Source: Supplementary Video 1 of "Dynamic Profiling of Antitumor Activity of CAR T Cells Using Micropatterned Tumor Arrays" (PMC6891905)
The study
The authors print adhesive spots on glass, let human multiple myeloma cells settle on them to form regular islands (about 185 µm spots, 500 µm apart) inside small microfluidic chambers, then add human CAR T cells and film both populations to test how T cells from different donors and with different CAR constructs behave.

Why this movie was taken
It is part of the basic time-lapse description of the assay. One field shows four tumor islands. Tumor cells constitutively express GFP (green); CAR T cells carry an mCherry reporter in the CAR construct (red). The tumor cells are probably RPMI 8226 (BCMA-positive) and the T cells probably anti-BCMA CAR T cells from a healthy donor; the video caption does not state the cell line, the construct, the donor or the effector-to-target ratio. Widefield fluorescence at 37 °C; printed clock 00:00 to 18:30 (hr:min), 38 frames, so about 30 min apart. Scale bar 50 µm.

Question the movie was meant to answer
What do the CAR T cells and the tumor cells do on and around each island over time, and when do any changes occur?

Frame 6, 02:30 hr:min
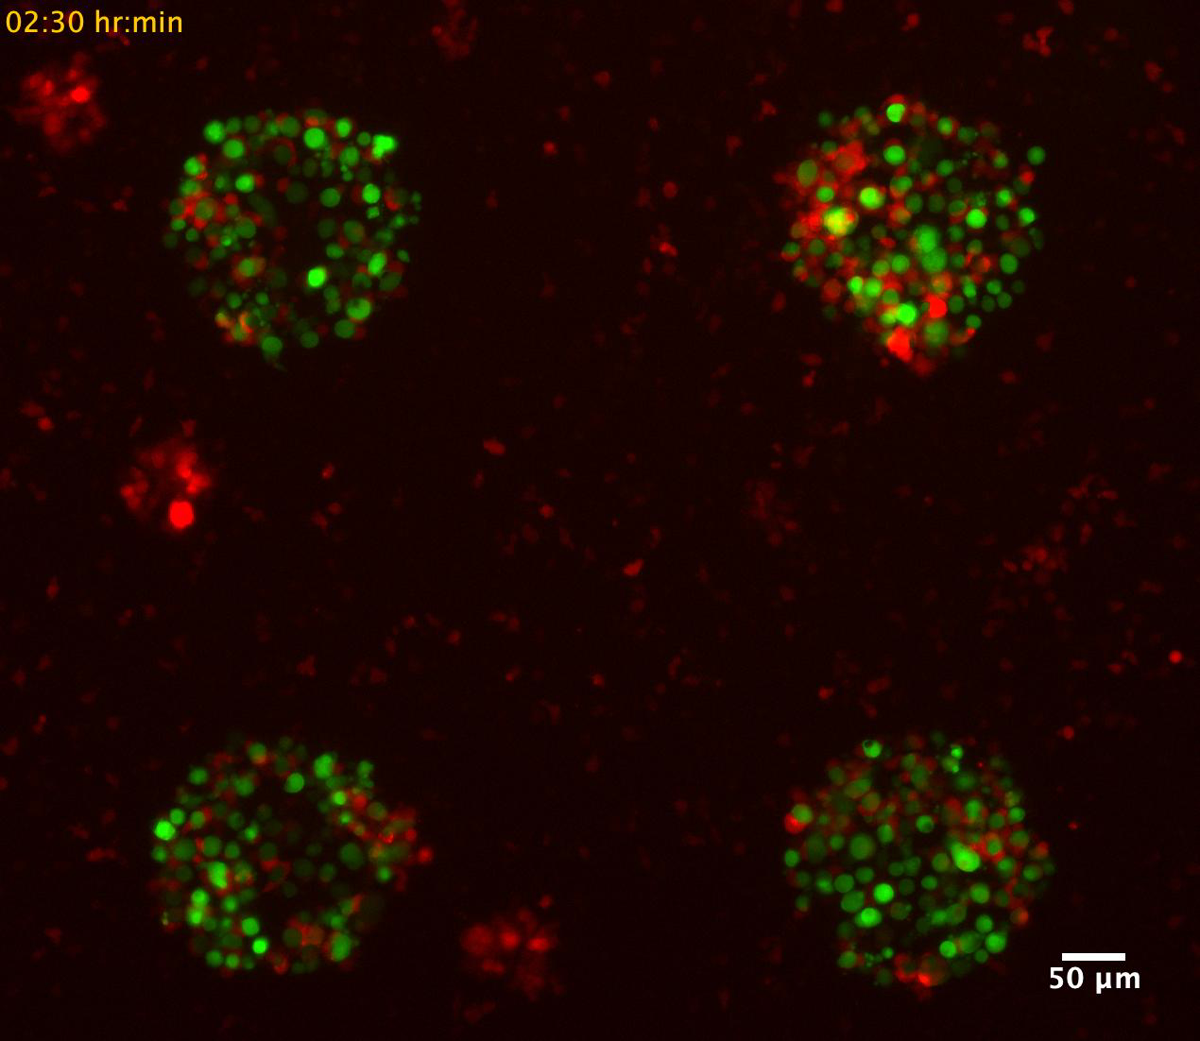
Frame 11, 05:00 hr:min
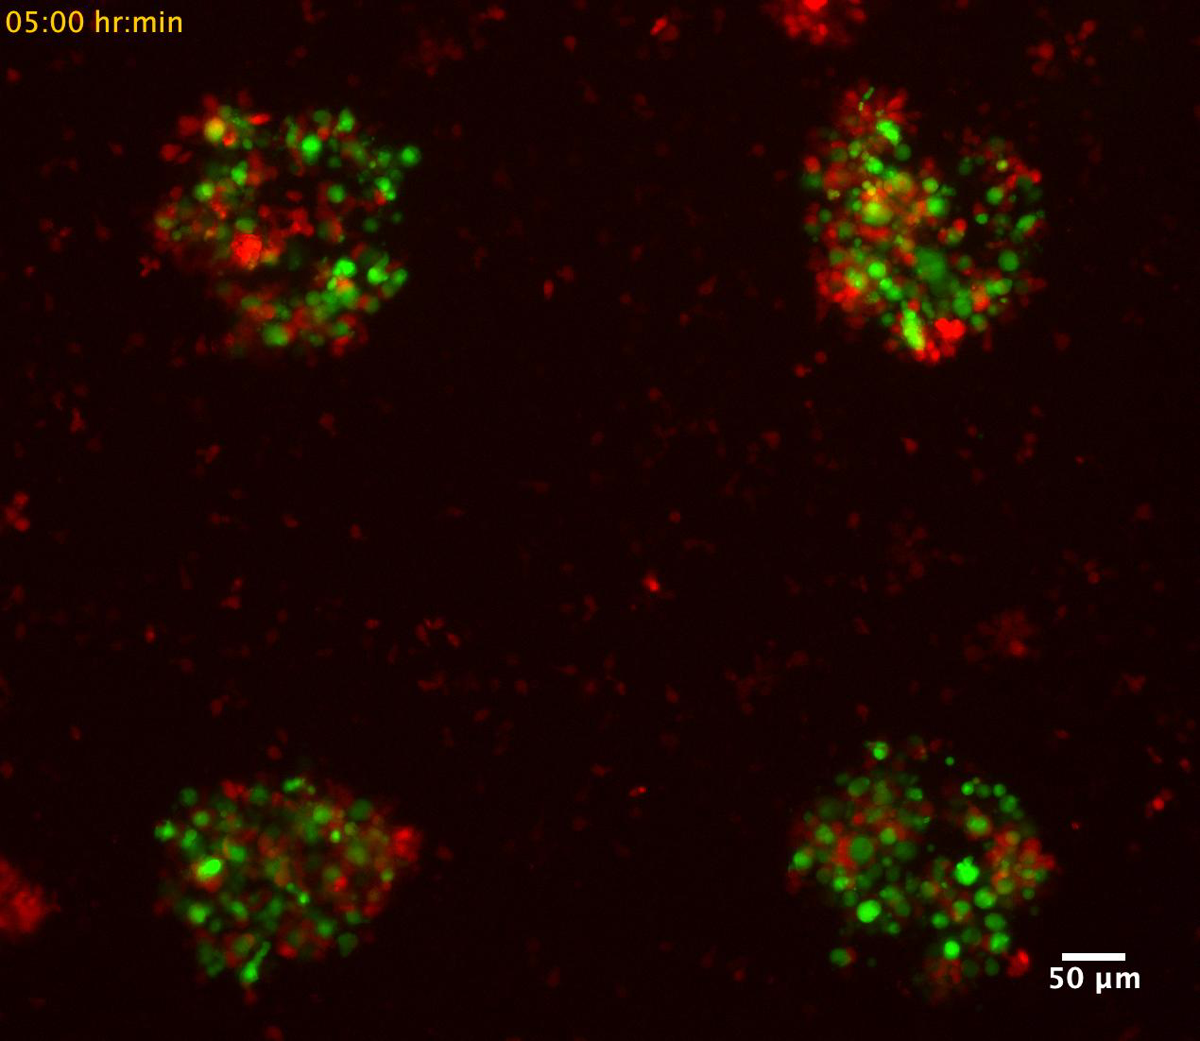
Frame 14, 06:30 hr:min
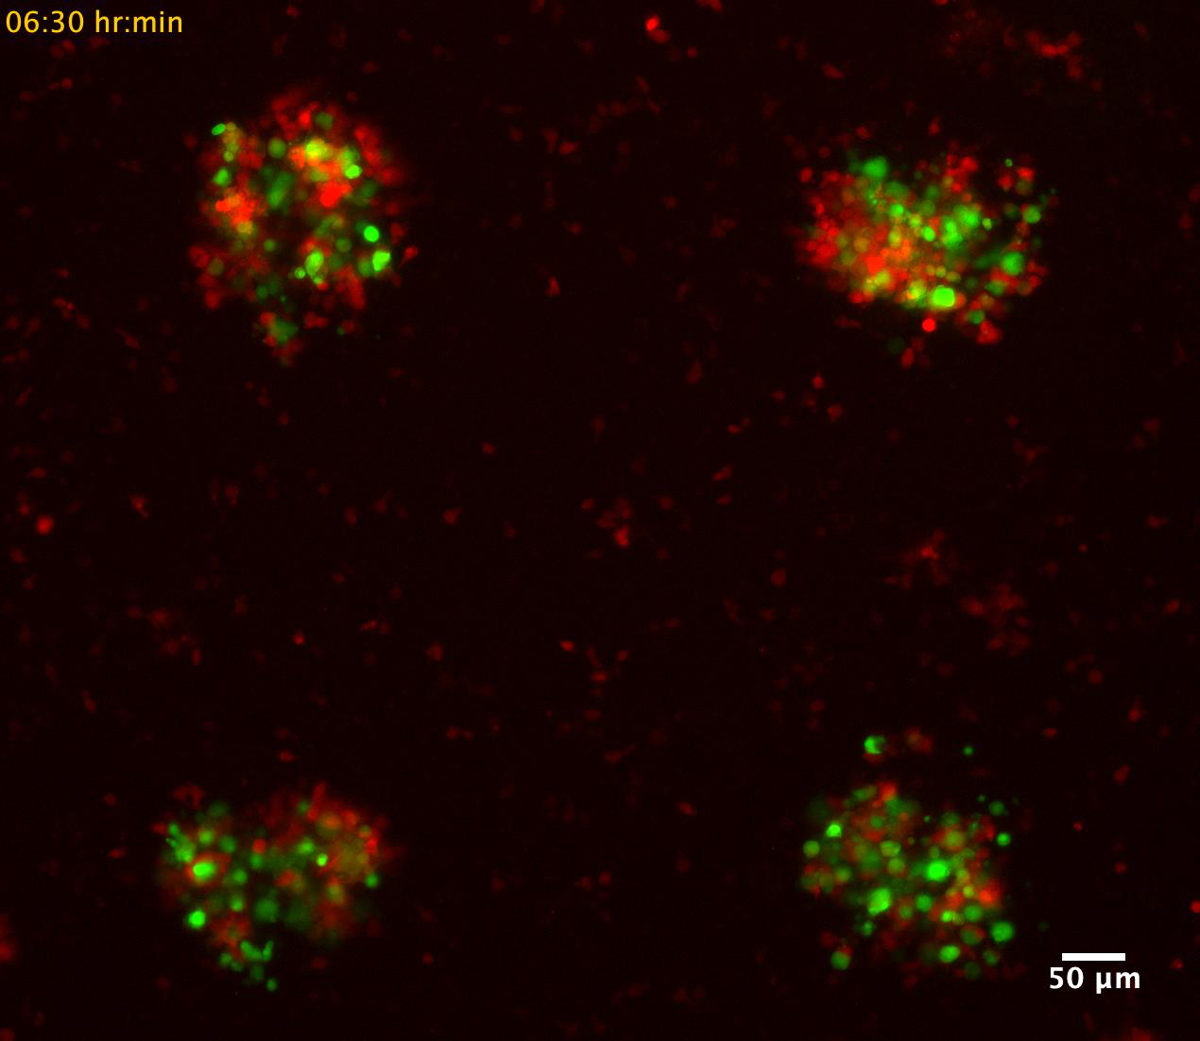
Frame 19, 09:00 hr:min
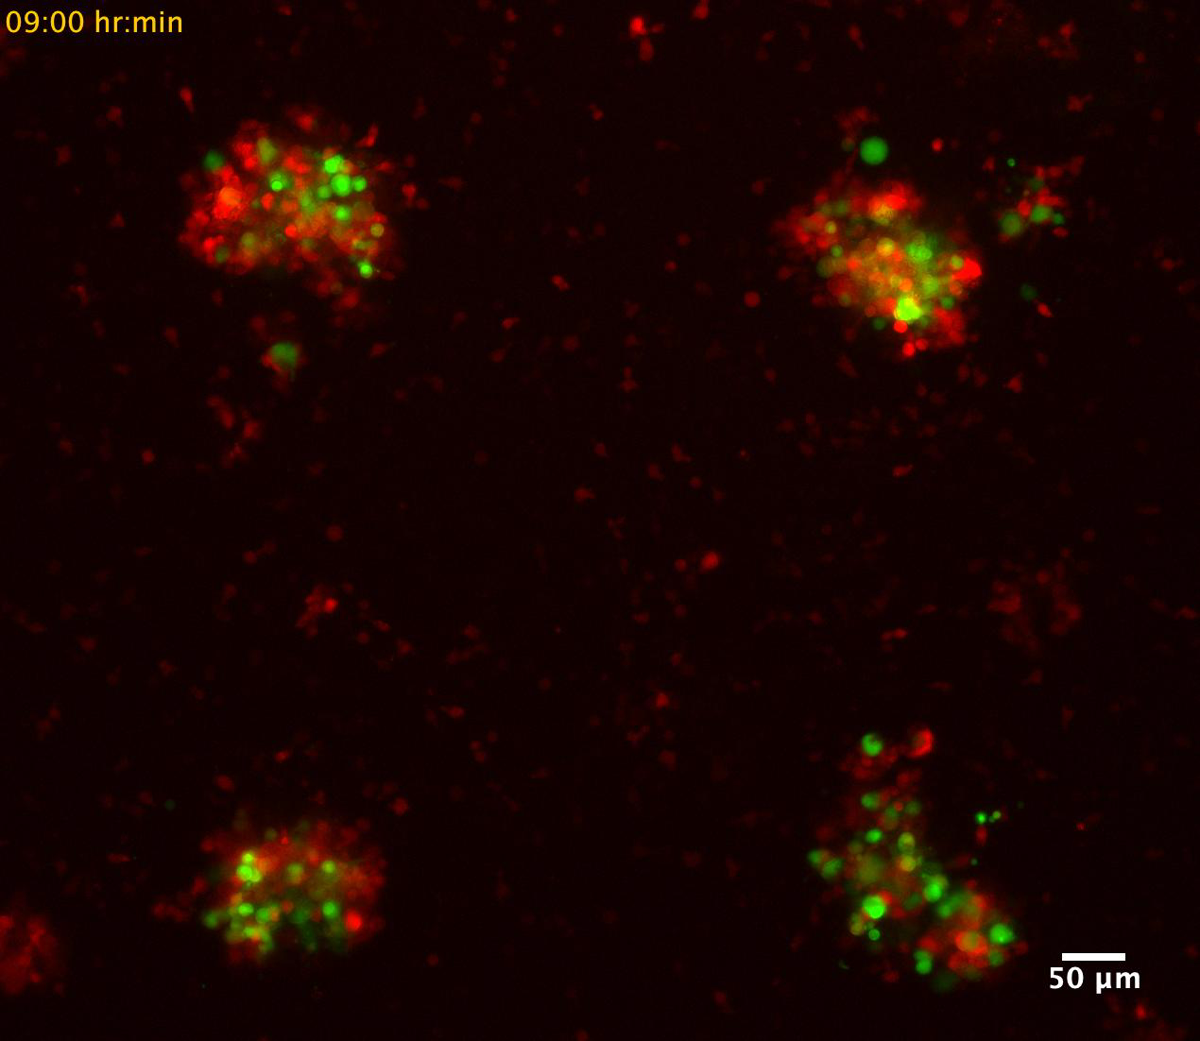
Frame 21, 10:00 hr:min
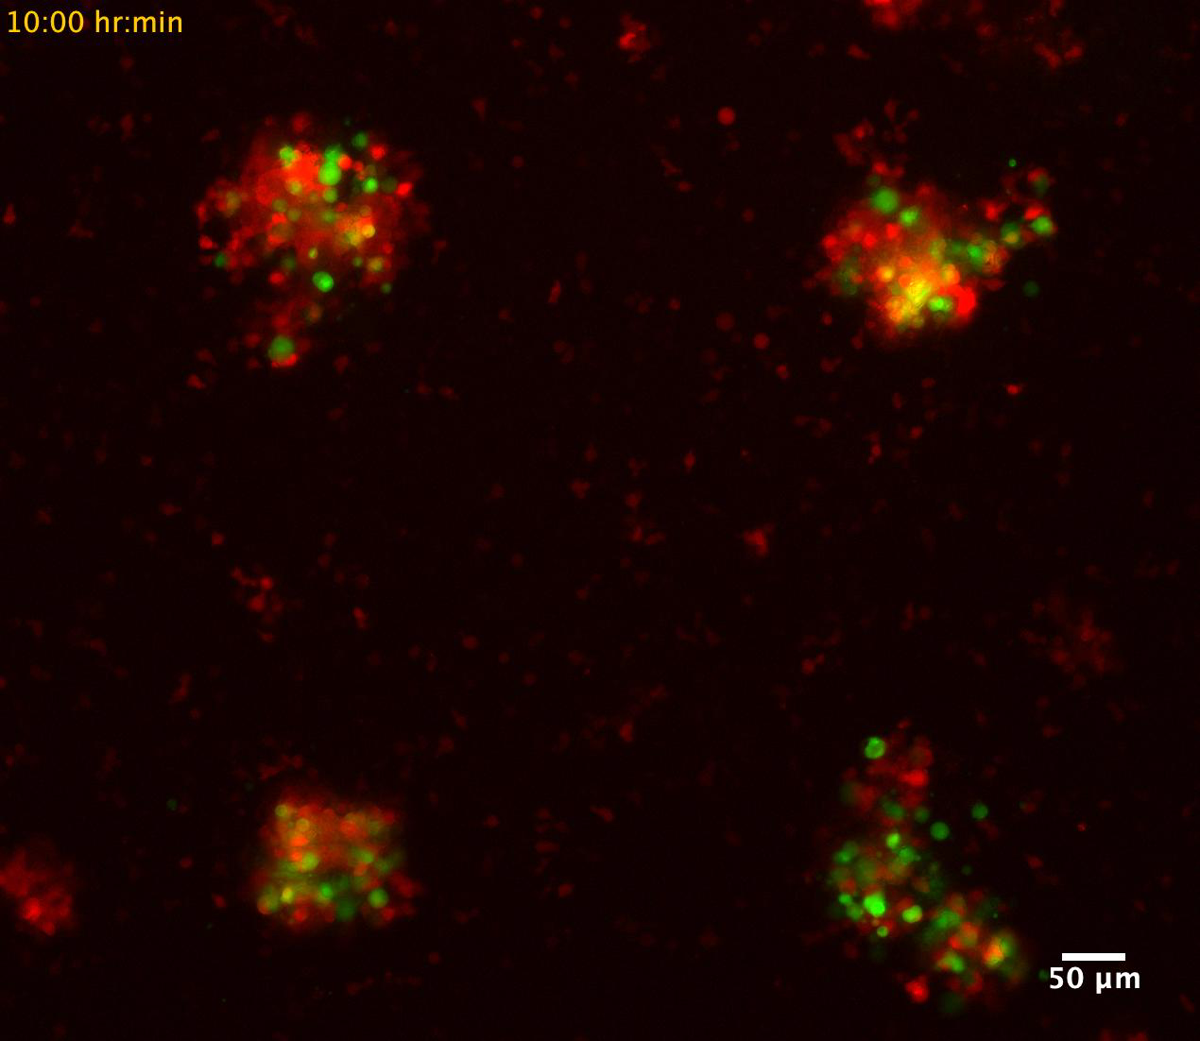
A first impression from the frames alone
Islands deform and contract within a shared time window, hours after first contact. T cells already touch every island at 00:00, yet the islands keep near-circular outlines until about 04:00. All four then open clefts or draw inward by 05:00-06:00 and become mixed aggregates by 06:30-09:00, although packets arrived at different times and in different amounts. The delay suggests a timed switch rather than simple crowding. Guess: T cell activation and cytokines such as IFN-gamma, known to raise ICAM-1 on many cells over hours, could increase adhesion until contractility beats the printed anchor. Gradual weakening of the adhesive spot is the main alternative.

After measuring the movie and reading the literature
Tumour islands crumple after an hours-long lag
Four of four islands of myeloma cells change little for about two to three hours after engineered T cells touch them and then contract over overlapping hours, a lag the authors already measured and showed to depend on the CAR, T cell dose and donor.

No control movie, force, cytokine or adhesion measurement exists here, so mechanism is untested. The event itself is real in 4 of 4 islands. CAR T cells sit on every island at 00:00, yet tumour cells shift only about 1 um per half hour until about 02:00. Movement passes 1.5 times baseline at 2.5-3.5 h and twice baseline at 4-5 h. Islands are half contracted at medians of 5.7-6.7 h.

'Switch' is too strong. Outlines roughen from the first frames and are already irregular at 04:00. Break points vary from 1.2 to 5.5 h with threshold, and the spread caused by threshold is larger than the spread between islands.

The reader's point that T cells arrived differently while islands collapsed together holds only loosely. The upper right island filled about three hours before the upper left, and their contraction differs little. But across 18 settings the order of contraction related to T cell load with opposite signs for half-contraction and 15% loss. Four islands with one start time cannot show independence. Local T cell signal did not predict local movement.

The paper reports the main result. It describes about 2 h of retained shape followed by killing and shrinkage and plots 24 islands per condition. Tumour-alone and untransduced islands stay nearly flat in Fig 3, though Fig 2g shows a modest area loss by 18 h. Spot weakening therefore contributes at most a little alone. Shrinkage starts at 1, 2, 3 and 7 h as E:T falls from 10 to 1, so the lag depends on dose and is no fixed clock; it is later with donor 2 and with tumour lacking BCMA.

On mechanism, the authors credit killing and collective T cell clusters. Small green bodies rise near onset in 3 of 4 islands, consistent with early death. Donor 2 kills early without early shrinkage, so killing alone is not sufficient. Clusters grew clearly before the acceleration in only 2 of 4 islands, and Fig S2 shows small clusters at E:T 5 when shrinkage is said to begin, so large clusters need not be the trigger. Killing plus collective pulling remains the best account, at 65%; pulling is inferred. IFN-gamma-induced ICAM-1 is supported elsewhere but not tested here.

The nearest paper is the source. Only the displacement measurements are new.

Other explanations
(1) Anchor weakening with time: about 5% as sole cause. Against: Fig 3b,d control area nearly flat to 18 h. For: in Fig 2g tumour-alone area is lower at 18 h than at 0 h (roughly 2.3 to 1.75 x10^4 um2, read off the plot), no different with untransduced cells, so some loosening or loss occurs; CAR wells fall to about 0.3 x10^4. Weakening helped by CAR T cells is not excluded. (2) Passive result of cell death, the authors' wording ('killing ... induces rapid shrinkage'): 35% as dominant. For: killing onset precedes or equals shrinkage at every E:T. Against: donor 2; inward movement with many green cells left. (3) Crowding by arriving T cells: about 15%. For: onset tracks E:T between wells; half-contraction tended to be earlier with more T cells (17/18 settings). Against: no local correlation; 15% loss tended the other way (13/18). (4) Soluble well-wide switch (IFN-gamma/ICAM-1): about 10%. For: overlapping timing despite 2.2-fold different mCherry. Against: shared loading time predicts this anyway; no cytokine data. (5) Artefact (drift, focus, bleaching, threshold): under 3% for the contraction, but thresholding does limit the timing. Options overlap, so figures need not sum to 100%.

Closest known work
Nearest: PMC6891905, the source itself (opened): same system, lag, shrinkage, controls and dose dependence; only per-cell displacement and mechanism are missing. PMC9166723 (opened, passages): T cell recruitment and cooperative killing of spheroids on chip; they fragment rather than contract. PMC8410835 (opened, passages): additive hits, contact-to-death lag 1.8 +/- 1.5 h; a lag, no contraction. PMC7669268 (opened, passages): T cell swarming by CCL3/CCL4; recruitment only. PMC7811529 (opened, passages): IFN-gamma raises ICAM-1 and aids CAR T killing; solid tumours, 24 h priming. PMC6143661 (opened, passages): LFA-1/ICAM-1 T cell clusters, mouse, 24-48 h. PMC11322607 (opened, passages): phased recruitment and killing over days. PMC11967296 (abstract only): IFN-gamma/TNF-alpha bystander killing. Left as new: only the movement measurements.

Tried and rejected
Break-point fits for onset (1.2-5.5 h by threshold). Radius of gyration (first frame inflated by background, detached bits late). Drift of the island toward its T cell-rich side: no consistent direction. Local T cell signal versus local speed or sector retraction: nothing consistent. Contraction independent of T cell load: withdrawn, sign unstable across settings. Clusters always precede contraction: rejected, 2 of 4. Controls keep their area fully: corrected by Fig 2g. GFP total as a death measure: mixed with bleaching and defocus. Searches found no direct precedent for T cells contracting adherent islands beyond the source.

